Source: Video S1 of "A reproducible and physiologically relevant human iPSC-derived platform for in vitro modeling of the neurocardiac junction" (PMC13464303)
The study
The authors make cardiomyocytes and sympathetic neurons from human induced pluripotent stem cells and culture them together, as a model for studying the human neurocardiac junction. The two cell types are plated in separate chambers of a two-well silicone insert, 9 × 10^4 cells per chamber, with a 500 µm gap between chambers. When the insert is removed (T0), Matrigel is added over the cells and gap, and both populations share a 1:1 mix of neural and cardiomyocyte media.

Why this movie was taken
It is a time-lapse of one co-culture at 7 days after insert removal (T7), as part of the basic description of the model. It is a single grey panel, apparently transmitted light, with no fluorescent marker and no drug treatment mentioned. No label says which side holds which cell type. The general live-imaging method gives 100 stacks overnight at 5 min intervals, but it is unsure whether this applies to this file. No clock or scale bar is visible in the supplied frames.

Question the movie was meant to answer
What do the two cell areas and the space between them look like at this stage, and what moves or changes, if anything, and where?

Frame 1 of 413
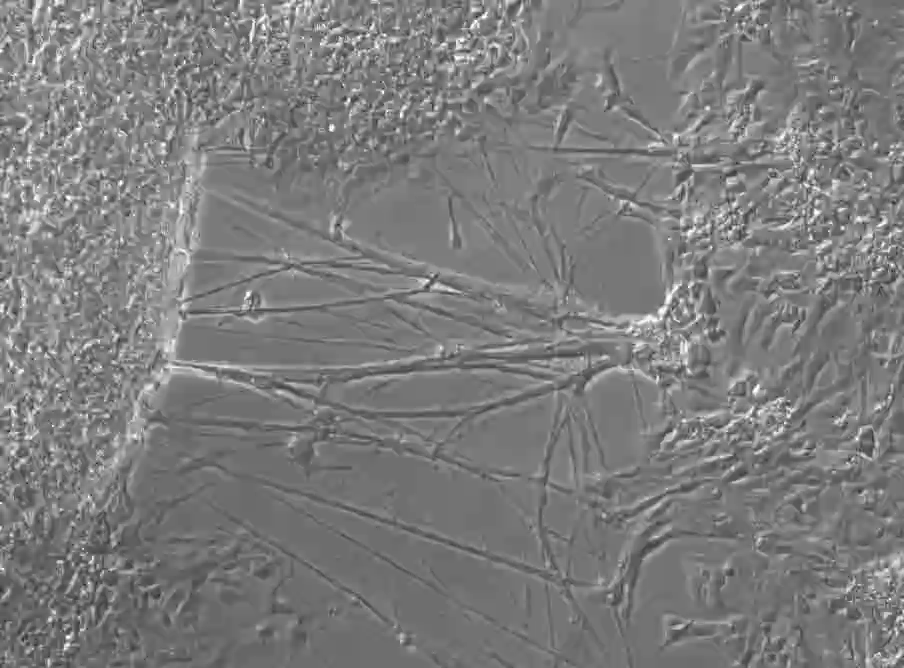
This co-culture rebuilds the human neurocardiac junction from two iPSC-derived populations: cardiomyocytes, which contract spontaneously and pull on their neighbours through cell junctions, and sympathetic neurons, which send axons toward them. In the heart, sympathetic varicosities lie close to cardiomyocytes and release noradrenaline, which raises beat rate and force through β-adrenergic receptors. Here the cells started 500 µm apart, so any contact had to be made by growth or migration through Matrigel.

After seven days, the cells have bridged the gap. Long, mostly straight processes, many bundled into thick cables, run from the edge of the dense, tightly packed layer to the looser area opposite, where several converge on a cluster of rounded cells. Their length, branching and bundling fit fasciculated axons, and their straightness suggests tension. A few cell bodies sit on or between the cables, probably migrating neurons or non-neuronal cells, and the dense layer has spread into part of the gap.

Morphology alone does not settle which side is cardiac: the dense sheet could be cardiomyocytes, with the opposite clusters being ganglion-like neurons, or the reverse. Rhythmic contraction would identify the muscle, and passive tugging on the cables would show mechanical coupling, but neither would prove working synapses.

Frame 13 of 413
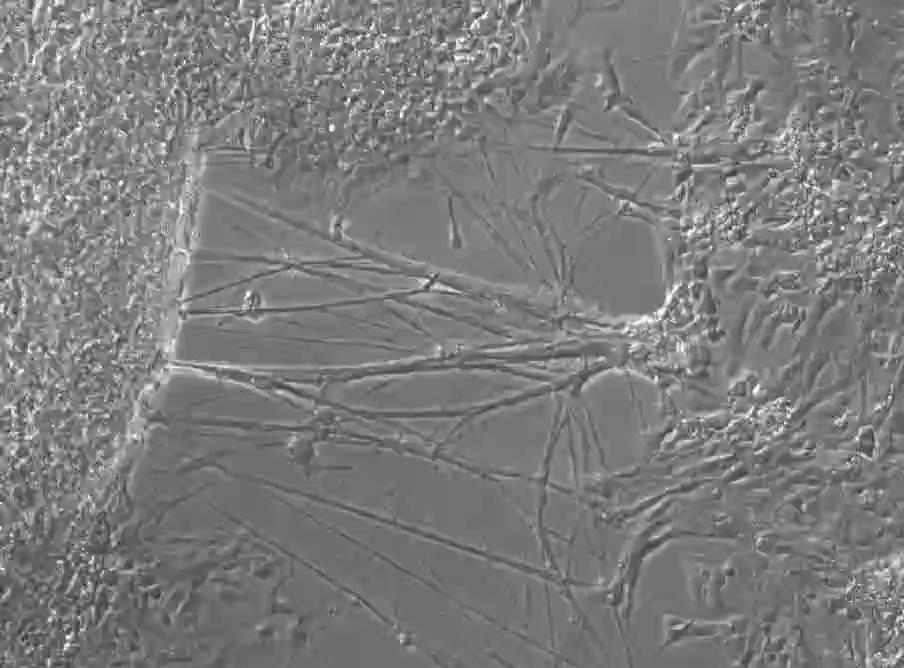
The bridge recoils, the first mechanical event of the recording. The rounded cluster and the ends of the cables joined to it start out drawn toward the interior of the looser area, then spring back toward the dense layer over about four frames, by well under 1% of the gap. The cables keep their branch points and attachments, and the dense layer does not move.

A small, fast and coordinated return of this kind fits cardiomyocytes relaxing at the end of a contraction, as calcium leaves the cytosol and cross-bridges let go. The cables would then be carried back passively by their own elasticity and that of the matrix. The pull came from the looser side, which makes that area the likelier place for muscle, though one release without its onset cannot prove a beat. The movement is far too quick and reversible for axon growth or cell migration, and neither is visible. It suggests that the cables are physically joined to moving tissue, and says nothing yet about synapses.

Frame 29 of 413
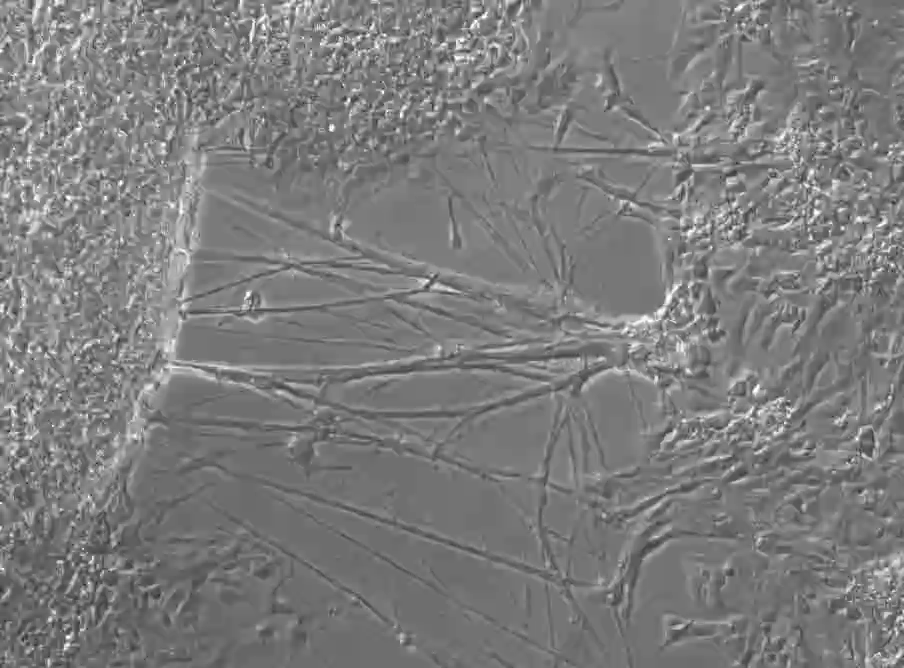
The co-culture is now between pulls: the cluster, the cables and the lone elongated cell in the gap all keep the places they reached after the recoil, and nothing grows or migrates. The earliest frames are coarsely compressed, so movement much smaller than that recoil could be lost here.

The quick recoil followed by stillness says something about time. If frames were 5 minutes apart, beating muscle would be caught at random phases, and growth cones and loose cells would often shift over more than an hour. A smooth return over a few frames and then rest fits a near real-time recording better, with the muscle in diastole, when cytosolic calcium is low.

The looser area's free edge curves smoothly inward between the points where cables attach. Cell sheets often take this shape when contractile tension is balanced by anchorage, so steady tension probably holds the bridge taut between beats.

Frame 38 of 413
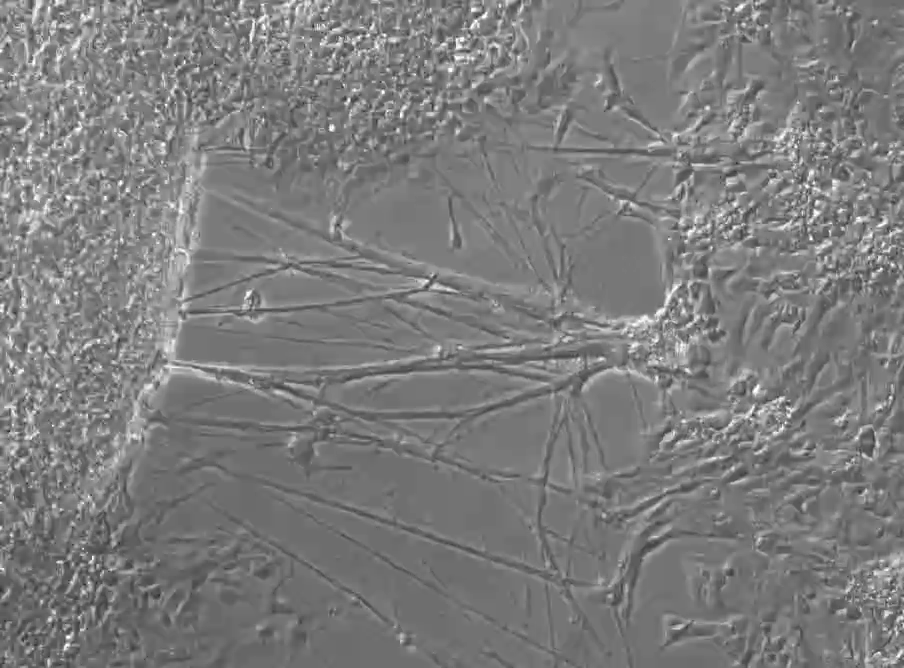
The co-culture stays in its resting phase throughout this interval: no cell area twitches, and the cables hold their lines from the dense layer to the rounded cluster where they converge. The cluster, the curved free edges beside it and the lone elongated cell in the gap stay in place, with only slight texture flicker in the looser area.

If the recording is near real time, these nine frames last less than half a second, and published single iPSC-derived cardiomyocytes rest from about 0.4 to almost 4 seconds between beats (PMC3984432). A pause of this length is therefore ordinary diastole for muscle that has just relaxed. It adds no new evidence about which side is cardiac, beyond the earlier recoil from the looser side.

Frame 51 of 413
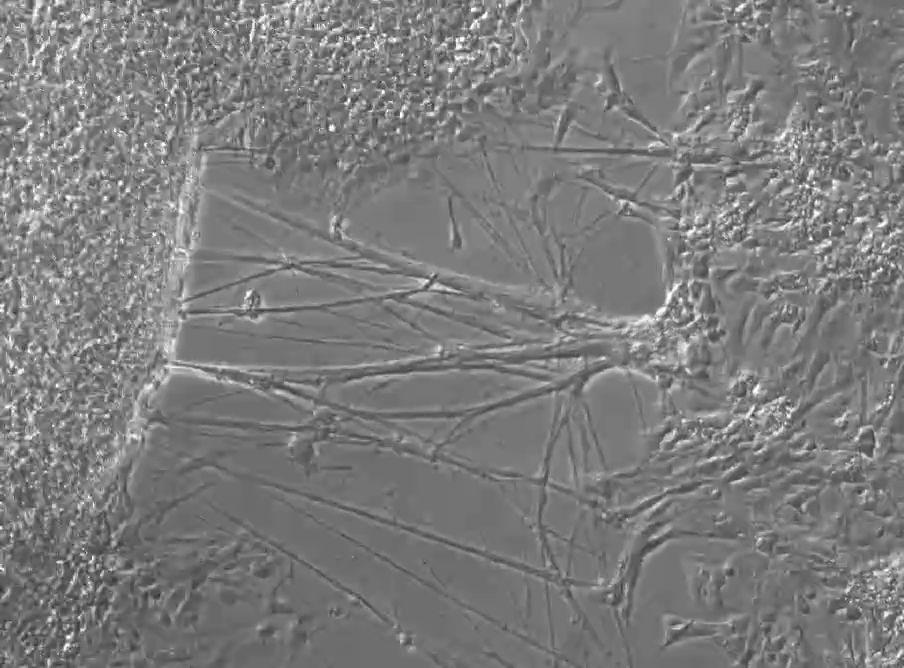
The culture contracts: this is the first full beat, with both pull and release. Around frames 43-44 the rounded cluster is jerked toward the interior of the looser area, stays there for about five frames, then returns almost fully by the end of the interval. The cables joined to it travel the same way and back, while the dense layer behind them stays still.

A fast pull, brief hold and full recoil is what calcium-triggered shortening of cardiomyocytes produces: calcium enters and is released from internal stores, cross-bridges pull, then calcium is pumped away and the tissue springs back. At ordinary video rate the beat would last about a third of a second, within the range for iPSC-derived cardiomyocytes. The muscle must lie in or just behind the cluster, on the looser side, because tissue there is drawn inward and the cables are stretched. The looser area is therefore probably the cardiac side, and the dense layer, which gives way only at its edge if at all, probably the neurons.

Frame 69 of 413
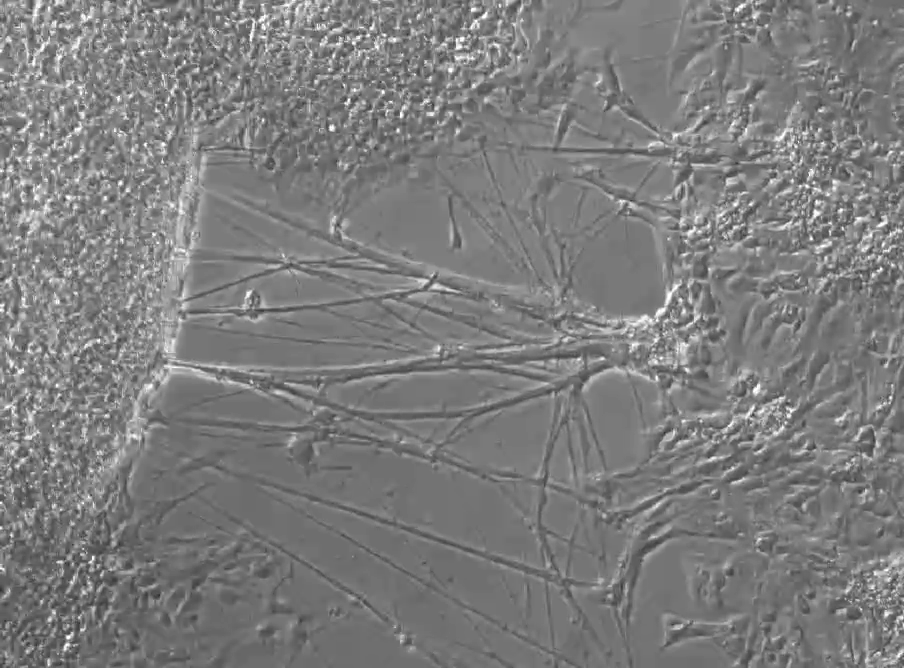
The muscle is back in diastole. The cluster settles the last small part of its return early in the interval, then holds its outline with the adjoining curved free edges, and the cables keep their lines into it. Slight texture changes among the granular cells beyond the cluster show no common direction, so they are not a second beat.

The full return to the same position shows that the junction behaves elastically on this time scale: the pull stretched the cables and matrix without tearing or sliding their attachments. Between beats, iPSC-derived cardiomyocytes drift slowly toward threshold under pacemaker currents and calcium leak, with little force, which would leave the tissue looking as quiet as it does here. Sympathetic firing or noradrenaline release could continue without visible movement, so the stillness says nothing about neural activity.

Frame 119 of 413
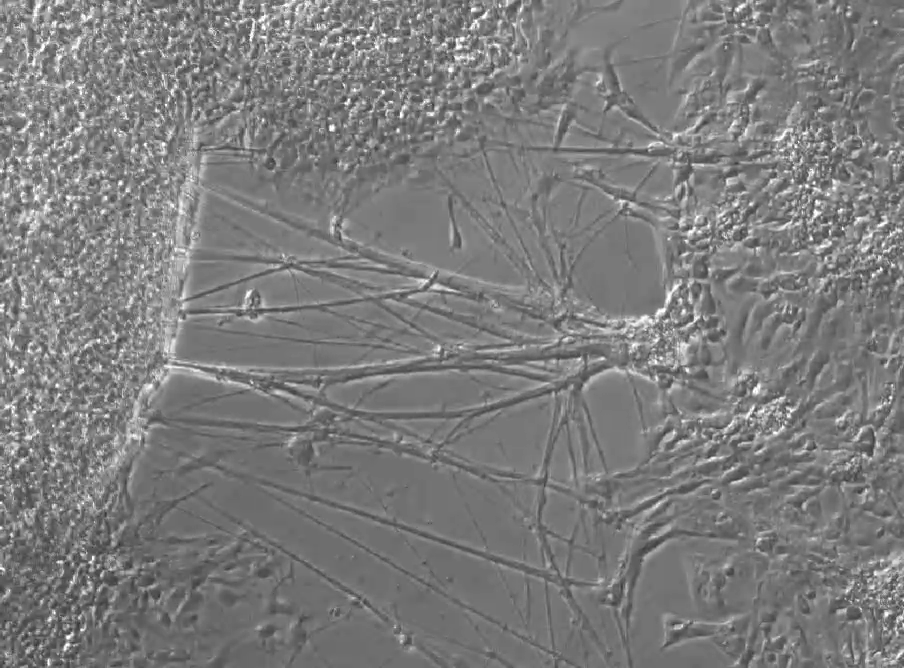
The cardiomyocytes beat again in this interval. After a long quiet stretch, the cluster begins to creep toward the looser area near frame 91, is pulled fully inward at frame 93, holds for about five frames and returns by about frame 102. The cables follow it both ways, and the tissue then rests to the end of the interval. This beat starts 49 frames after the previous one, so the contractions look like repeated, spontaneous pacing.

The pull reaches across the gap but weakens on the way. The cable ends move nearly as far as the cluster, the cables move less in mid-gap and least where they meet the dense layer, whose cells stay still. The cables therefore act as elastic strands held at the dense edge and tugged at the cardiac end, which is direct evidence of mechanical coupling. Some fine neurites in the gap look crisper now, but this is probably clearer compression rather than growth, since nothing is seen extending.

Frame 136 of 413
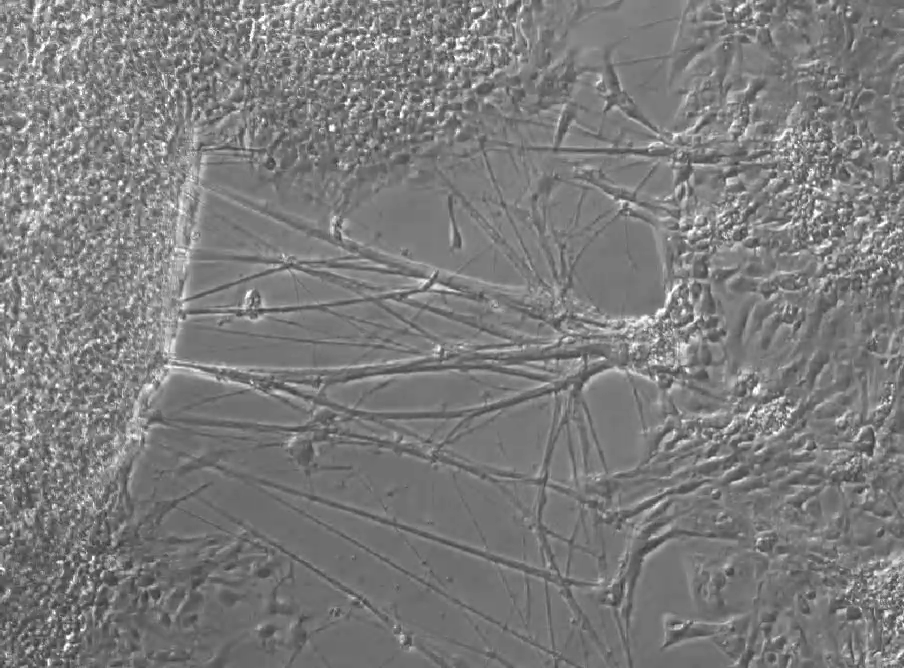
The muscle rests throughout this interval. The rounded cluster, the cables converging on it and the curved free edges beside it hold their places, and the slight texture changes among the granular cells have no shared direction. This is the diastolic pause after the beat near frame 93.

The looser area is not one uniform tissue: beyond the cluster, clumps of small rounded cells sit on or among broad, flattened and elongated cells. The flattened cells hardly moved during the last beat although they border the cluster that was pulled hard. They could be spread cardiomyocytes held flat by strong adhesion, but fibroblast-like or glia-like cells, which often arise in iPSC differentiations, can look similar. If they are non-muscle, they could give the contracting cells a firm base to pull against. Shape alone does not decide between these.

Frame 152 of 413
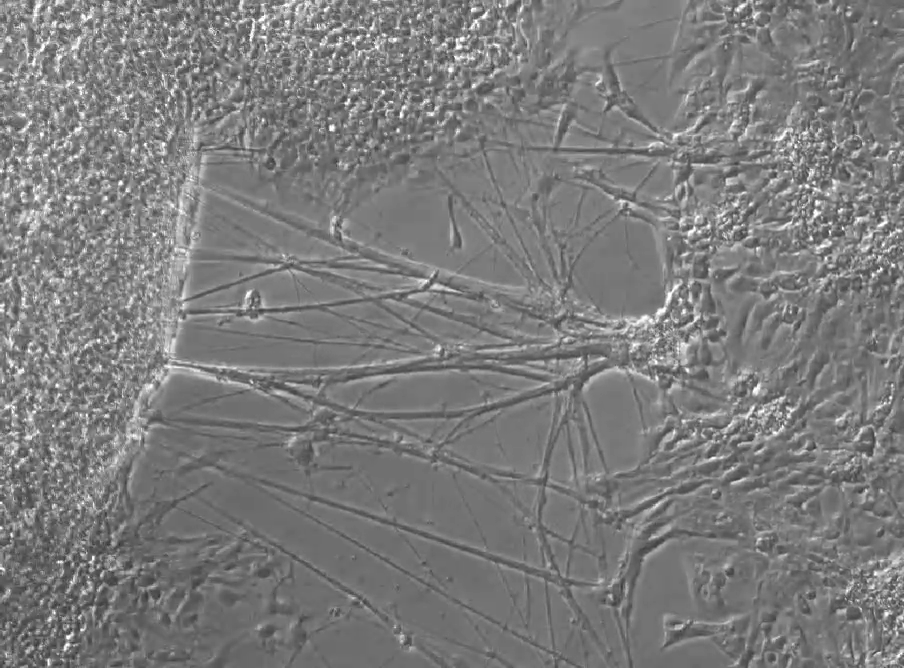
The cardiomyocytes beat a third full time. The cluster is pulled toward the interior of the looser area at frame 138, about 45 frames after the previous beat, moves a little further until frame 143, then relaxes and is nearly back by frame 150. The cables are drawn with it and recoil with it.

The force is channelled rather than spread evenly. The upper rim of the lower cell-free window, which carries a cable into the cluster, bends with the beat. The thin outer rim of the upper window and the fine neurite inside it shift only about a tenth as far, so they are shielded by firm attachments. Several granular clumps farther into the looser area twitch by smaller amounts within a few frames of the cluster. Being separated from it by cells that barely move, they are probably contracting themselves, in step through gap-junction coupling, and this strengthens the reading of the looser area as cardiac.

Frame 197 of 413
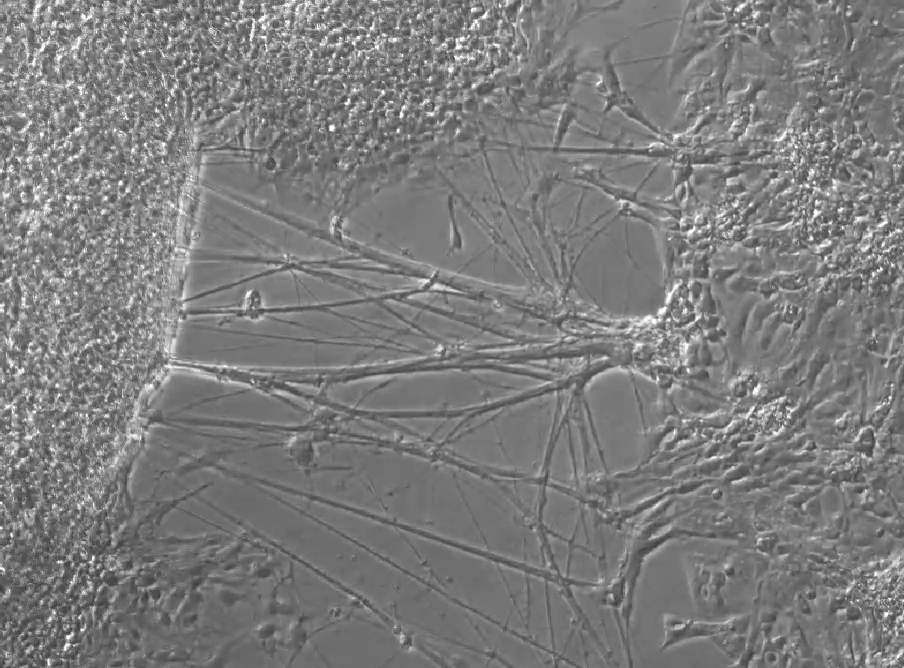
The cardiomyocytes are contracting as this interval ends. After the previous beat has settled, the culture rests for about forty frames; near frames 190-192 the cluster is drawn inward again, and at frame 197 it is still held most of the way toward the interior of the looser area. The cables are pulled along, and the granular clumps on that side shift with the cluster by smaller amounts, while the dense layer stays still.

This contraction comes about 54 frames after the last, a slightly longer pause than before, so the rhythm is close to regular but not exact. Small beat-to-beat variation is common in spontaneously pacing iPSC-cardiomyocytes and needs no neural input. At ordinary video rate, these intervals are about one and a half to two seconds, which is within the published range for such cells (PMC3984432). The bridge itself does not grow or migrate, and its neurites return to the same lines between beats.

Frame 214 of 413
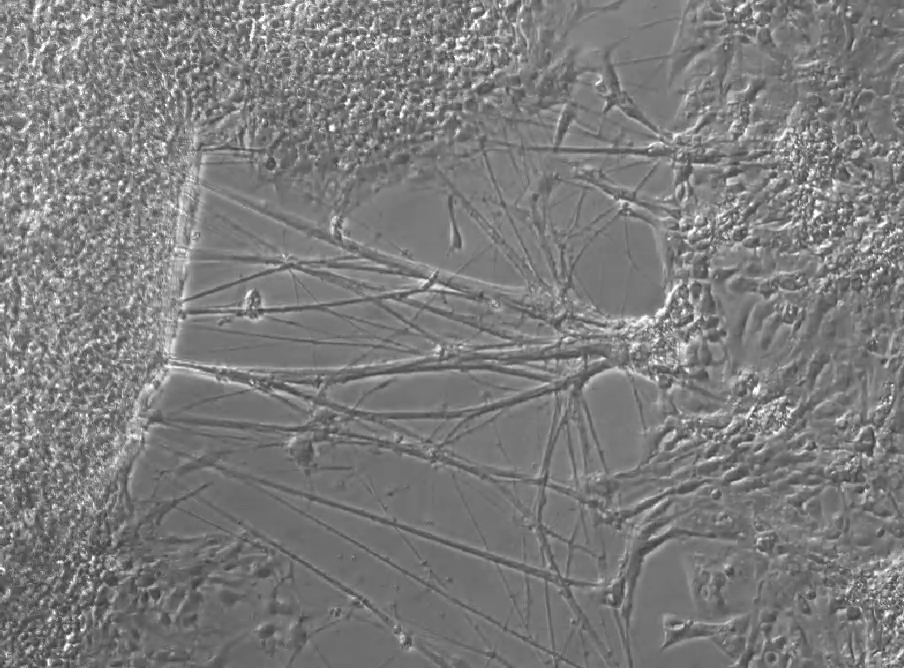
The muscle relaxes. At the start of this interval the cluster is still drawn into the looser area, then it and the cable ends slide back toward the dense layer and reach rest by about frame 204. The granular clumps return over the same few frames, and the rest of the interval is quiet.

This beat pulled in within about three frames but released over roughly eight. Slower relaxation than contraction is typical of cardiomyocytes: calcium floods in quickly through channels and store release, but must be pumped back into the sarcoplasmic reticulum and out of the cell before cross-bridges let go, and these pumps are often weak in immature iPSC-derived cells. Elastic recoil of the stretched cables probably helps to pull the cluster back. The cables keep their attachments throughout, so the junction withstands the load.

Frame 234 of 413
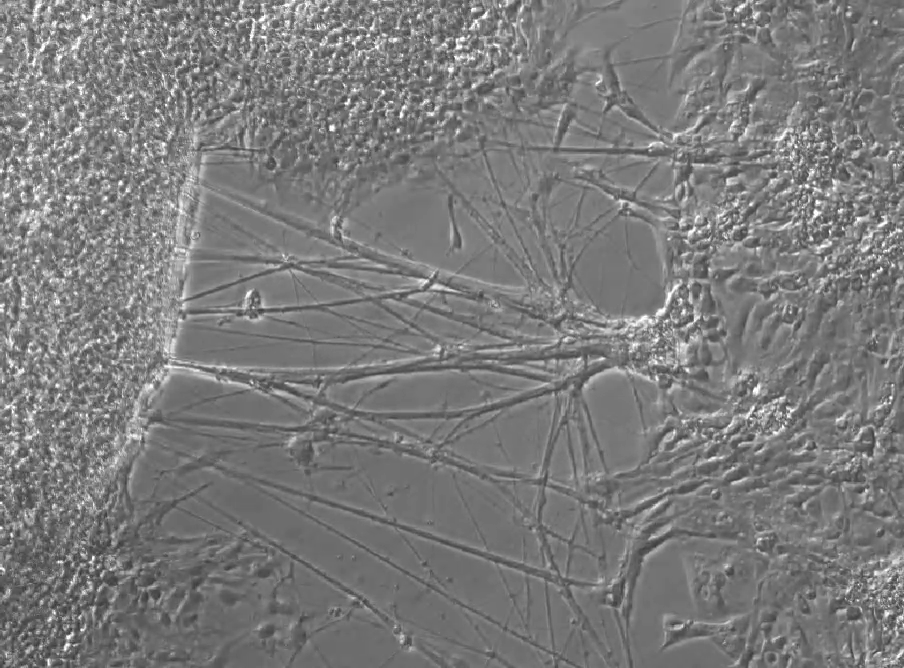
The cardiomyocytes are between beats, and nothing grows or migrates. The cluster and the broad ridged cells beyond it change only faintly in texture, the cell-free windows beside the cluster keep their rims, and the cables keep their attachments.

This resting architecture suggests how the beating load is anchored. Next to the lower window, elongated cells lie roughly parallel and lead toward points where cables join the looser area. Cells often align along sustained or repeated tension, or along neurites and matrix that guide their spreading, so these cells probably help hold the cables against each pull. Fibroblast-like cells, glia or elongated cardiomyocytes could all do this.

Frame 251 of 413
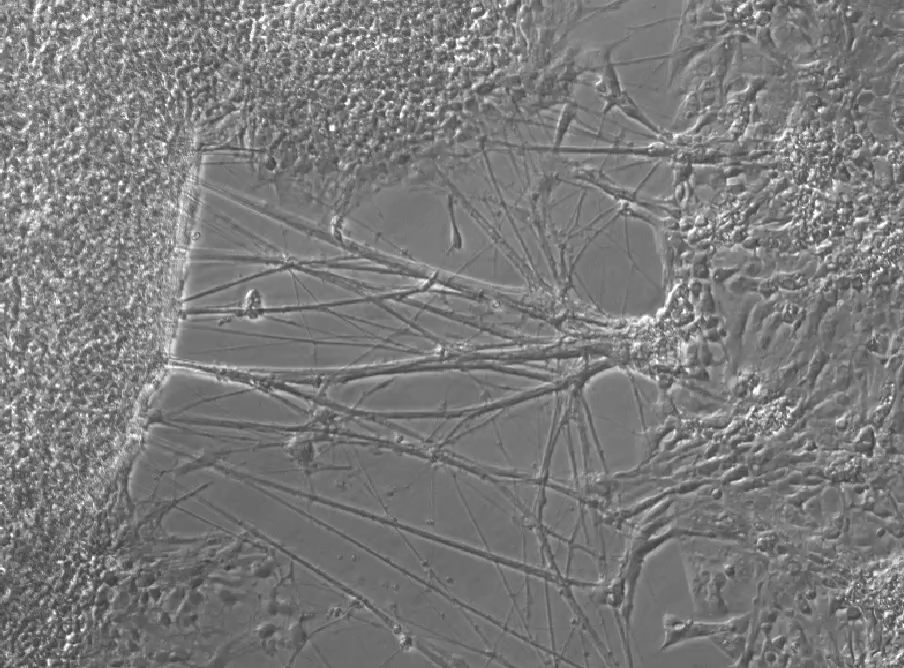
The cardiomyocytes beat again. After a rest, the cluster is pulled toward the interior of the looser area at frame 242, about 50 frames after the previous contraction, and has mostly relaxed by frame 250. The cables are drawn with it, while the branch point of the fine neurite in the upper window shifts only slightly.

The movement is confined to the looser side and to the strands attached to it. The dense layer is at least as granular, so a comparable movement there would be easy to see, yet it does not take part. This fits a layer of non-contractile cells, probably the sympathetic neurons, sending axons to the muscle. The similar size and direction of each beat suggest that the same cells are activated each time, as expected when a local pacemaker drives electrically coupled muscle.

